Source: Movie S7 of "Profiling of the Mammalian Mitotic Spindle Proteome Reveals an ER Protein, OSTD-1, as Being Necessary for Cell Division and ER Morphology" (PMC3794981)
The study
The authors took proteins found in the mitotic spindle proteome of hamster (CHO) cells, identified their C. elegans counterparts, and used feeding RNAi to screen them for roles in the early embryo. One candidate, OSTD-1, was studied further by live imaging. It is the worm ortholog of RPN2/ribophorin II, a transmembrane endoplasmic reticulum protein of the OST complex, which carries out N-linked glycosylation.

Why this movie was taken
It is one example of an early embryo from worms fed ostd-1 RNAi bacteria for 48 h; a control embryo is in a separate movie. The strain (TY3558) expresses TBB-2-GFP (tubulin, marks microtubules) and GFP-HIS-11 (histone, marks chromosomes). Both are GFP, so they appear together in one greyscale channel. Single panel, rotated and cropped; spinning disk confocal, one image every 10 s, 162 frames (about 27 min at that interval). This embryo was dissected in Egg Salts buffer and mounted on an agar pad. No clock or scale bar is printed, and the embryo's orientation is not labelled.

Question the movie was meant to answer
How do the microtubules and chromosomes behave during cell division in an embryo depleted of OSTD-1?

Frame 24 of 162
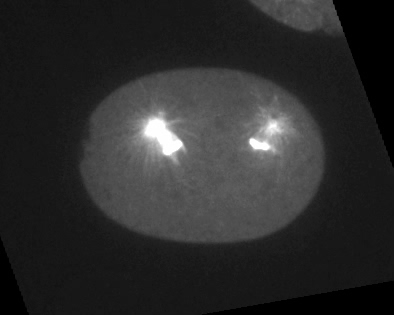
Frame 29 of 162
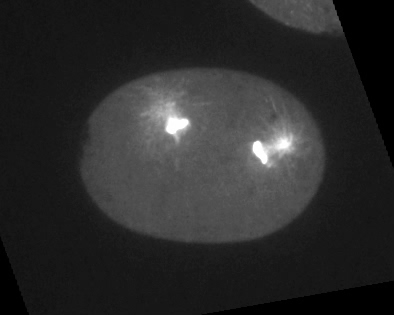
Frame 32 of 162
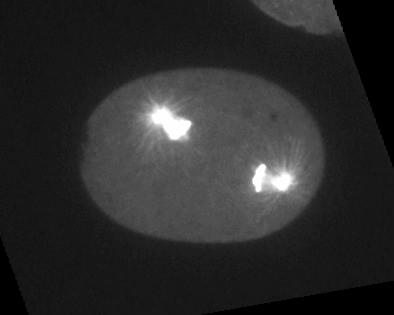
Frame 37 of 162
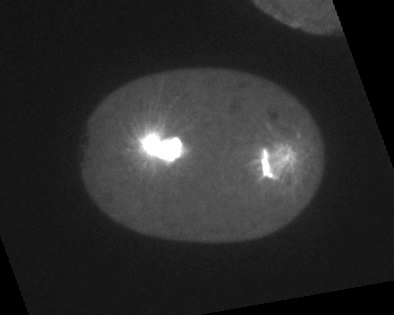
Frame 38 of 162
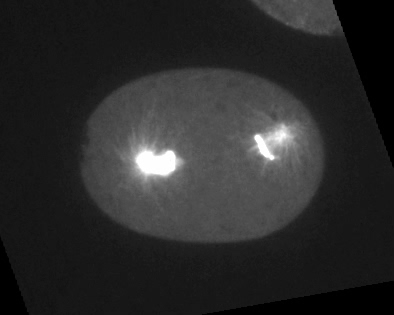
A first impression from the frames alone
The two half-spindles swing with large, slow and apparently different rhythms, drifting from in phase to opposed and back. Seen: the second plate lies closest to one flank near frames 28, 40 and 52, and closest to the other near frames 33, 48 and 60. That is about 12-15 frames per cycle, or 2-2.5 min at 10 s per frame. The first plate completes roughly one cycle, near one flank at about frames 29-33, the other at about 42, and back at 50, so about 3 min or slightly more. The units share a flank near 24-28, are opposed at about 33-48, and share a flank again at 52. The second plate sweeps more than a third of the embryo's width. Known: normal zygote rocking has a period of tens of seconds, mainly at the posterior pole, within one joined spindle. Inference: two cortical-pulling oscillators with different periods would produce this phase slip. It explains the apparent switching between coupled and uncoupled motion better than a weak link does. Slow rhythm could reflect missing spindle stiffness, altered force-generator turnover, or a persistent pre-anaphase state.

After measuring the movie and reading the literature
Separated half-spindles swing slowly and widely across embryo
In one of one OSTD-1-depleted worm embryo tracked in detail, two sets of chromosomes, each held by its own single pole, sweep from side to side: the right one makes two regular cycles about eight times slower than published normal spindle rocking, while the left makes only one return trip between long pauses.

Stated first: the cause was not tested. There is no force perturbation, no depth data, and only one embryo with this rhythm.

In the normal worm zygote both pronuclei share one spindle, whose poles rock briefly in anaphase; a published 1 s measurement gives 56.8 mHz, about 18 s per cycle. The embryo in Movie S7 does something else. From its first frames two asters stand well apart, each with its own chromatin, and no joined spindle appears. The paper labels this a missing midzone; the movie shows the two units were already separate.

From about frame 24 both units sweep across the cell. The right unit makes two clean cycles, turning at frames 26, 35, 41, 48 and 54, with a fitted period of 14 frames (140 s) and an excursion of 0.44 of embryo width. Its claimed return near frame 60 does not reach the flank. The left unit rests near one flank until frame 35, crosses and comes back by 50, then rests again. The embryo and its neighbour barely move, and 10 s sampling cannot turn an 18 s rhythm into 140 s.

So the slow swing is real in 1 of 1 embryo, but two different rhythms are not established. Between frames 34 and 51 the units oppose each other (r = -0.83) with similar half-swing times; the apparent slip comes from the left unit's pauses. The opposition is weak: unrelated oscillators match it 16% of the time, although a circular-shift test ranks it 0.023. Earlier the two moved together (+0.93), and over frames 24-60 r is only -0.32.

Movie S10, another ostd-1 embryo with separated pronuclei in a different medium, also swings widely, but faster and irregularly. Its left-right correlation is -0.58 with poor frames dropped and -0.14 without. Wide swinging thus appears in 2 of 2 separated-unit embryos and 0 of 4 with joined spindles, S4, S5, S6 and S2, by eye only; numerical tracking of S4-S6 failed. That association suggests separation matters, without proving it.

The best explanation is ordinary cortical pulling on two weakly centred asters. Single-pole models predict longer periods as restoring force falls, and relaxation-type motion when pulling dominates. Driver, centring loss and mitotic delay are inferred. Coupling, Egg Salts, and circling in depth remain open.

The passages I found in the paper report no swing, and Fig 3B jumps from 3:50 to 18:10. It is a new case of a known kind. Deciding experiment: fast 3D tracking in several separated-unit embryos, with and without partial gpr-1/2 depletion.

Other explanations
Probabilities overlap; 2, 4 and 6 can hold together with the best explanation.
1. Two independent oscillators with different periods (first reader): about 15%. For: left fit 18.3 frames against right 13.7. Against: about one left cycle, matching half-swing times, pauses.
2. Cytoplasmic or aster-overlap coupling forces opposed motion: about 15%. For: r = -0.83 in S7 frames 34-51; circular-shift rank 0.023; ER in S10 looks swept round the cell at frames 56-62, by eye; S10 r = -0.58, p = 0.018 over frames 50-68. Against: same-direction motion at 20-27 (r = +0.93) and only -0.32 over 24-60; 16% chance rate; S10 r is -0.14 over 50-66 with no frames dropped; that p ignores autocorrelation.
3. Undersampled normal rocking: under 3%. Sampling 56.8 mHz at 100 mHz aliases to about 43 mHz, not 7 mHz; 7 mHz needs a true rate near 93 or 107 mHz, with implausible speeds at this amplitude (arithmetic).
4. Circling around the long axis seen in one plane: about 20%, untested. For: right-unit brightness rises with |y| (0.58). Against: frames 45-46 are bright mid-crossing, and the left shows the reverse (-0.34).
5. Rolling, drift or bulk flow as sole cause: under 3% (outline and neighbour fixed).
6. Egg Salts or osmotic effect as contributor: about 15%. This was the one embryo in that buffer. S10 in Shelton's medium argues it is not necessary for swinging, but does not exclude it for the 140 s period.

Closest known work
Nearest opened: PMC13277819 (keyword passages): transverse anaphase oscillations in C. elegans, 56.8 mHz, maximum angle 26.8 degrees, attributed to cortical pulling. Same kind of motion; joined spindle, about 8 times faster. What is left as new: a slow, wide swing of two separate one-pole units, in 1 embryo.
PMC11297845 (keyword passages): model of one spindle pole under cortical pulling; lower restoring force gives longer period; relaxation oscillations in the weak-restoring limit, a feature it says is not reportedly observed in the C. elegans spindle. No separated units.
PMC2924899 (keyword passages): cortical pulling and transverse oscillations in one-cell embryos; joined spindle.
PMC10627822 (keyword passages): asters without nuclei are spaced by cortical and cytoplasmic pulling; no oscillation of separated units in passages read.
PMC11022077 (abstract only): pam-1 attachment defects delay first mitosis through the checkpoint.
Work on severed spindles, monopolar zyg-1 embryos and pulling-force thresholds (Grill, Pecreaux) is recalled or seen in citations, not opened.

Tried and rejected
Phase-slip reading: unproven; the left has one cycle plus pauses. Scripted dark-vacuole tracking jumped to wrong minima; not used. Optical flow spread motion from the bright units into empty background; not used as evidence of flow. Focus measurement did not settle circling against planar swing: the two units gave opposite signs. The same-measure track in S4-S6 was spoiled by poor segmentation (width 109 px in S5; jump at frame 33 in S4), so absence in joined spindles has no valid measurement and rests on viewing. The S10 tracker scored under 20 for the right nucleus at frames 61 and 62 and for both at 52; these were dropped after inspection and the window became 50-68, changing r from -0.14 to -0.58. I therefore do not rest coupling on S10. Not run: 3D or fast tracking, force perturbation, more separated-unit embryos (no data here).

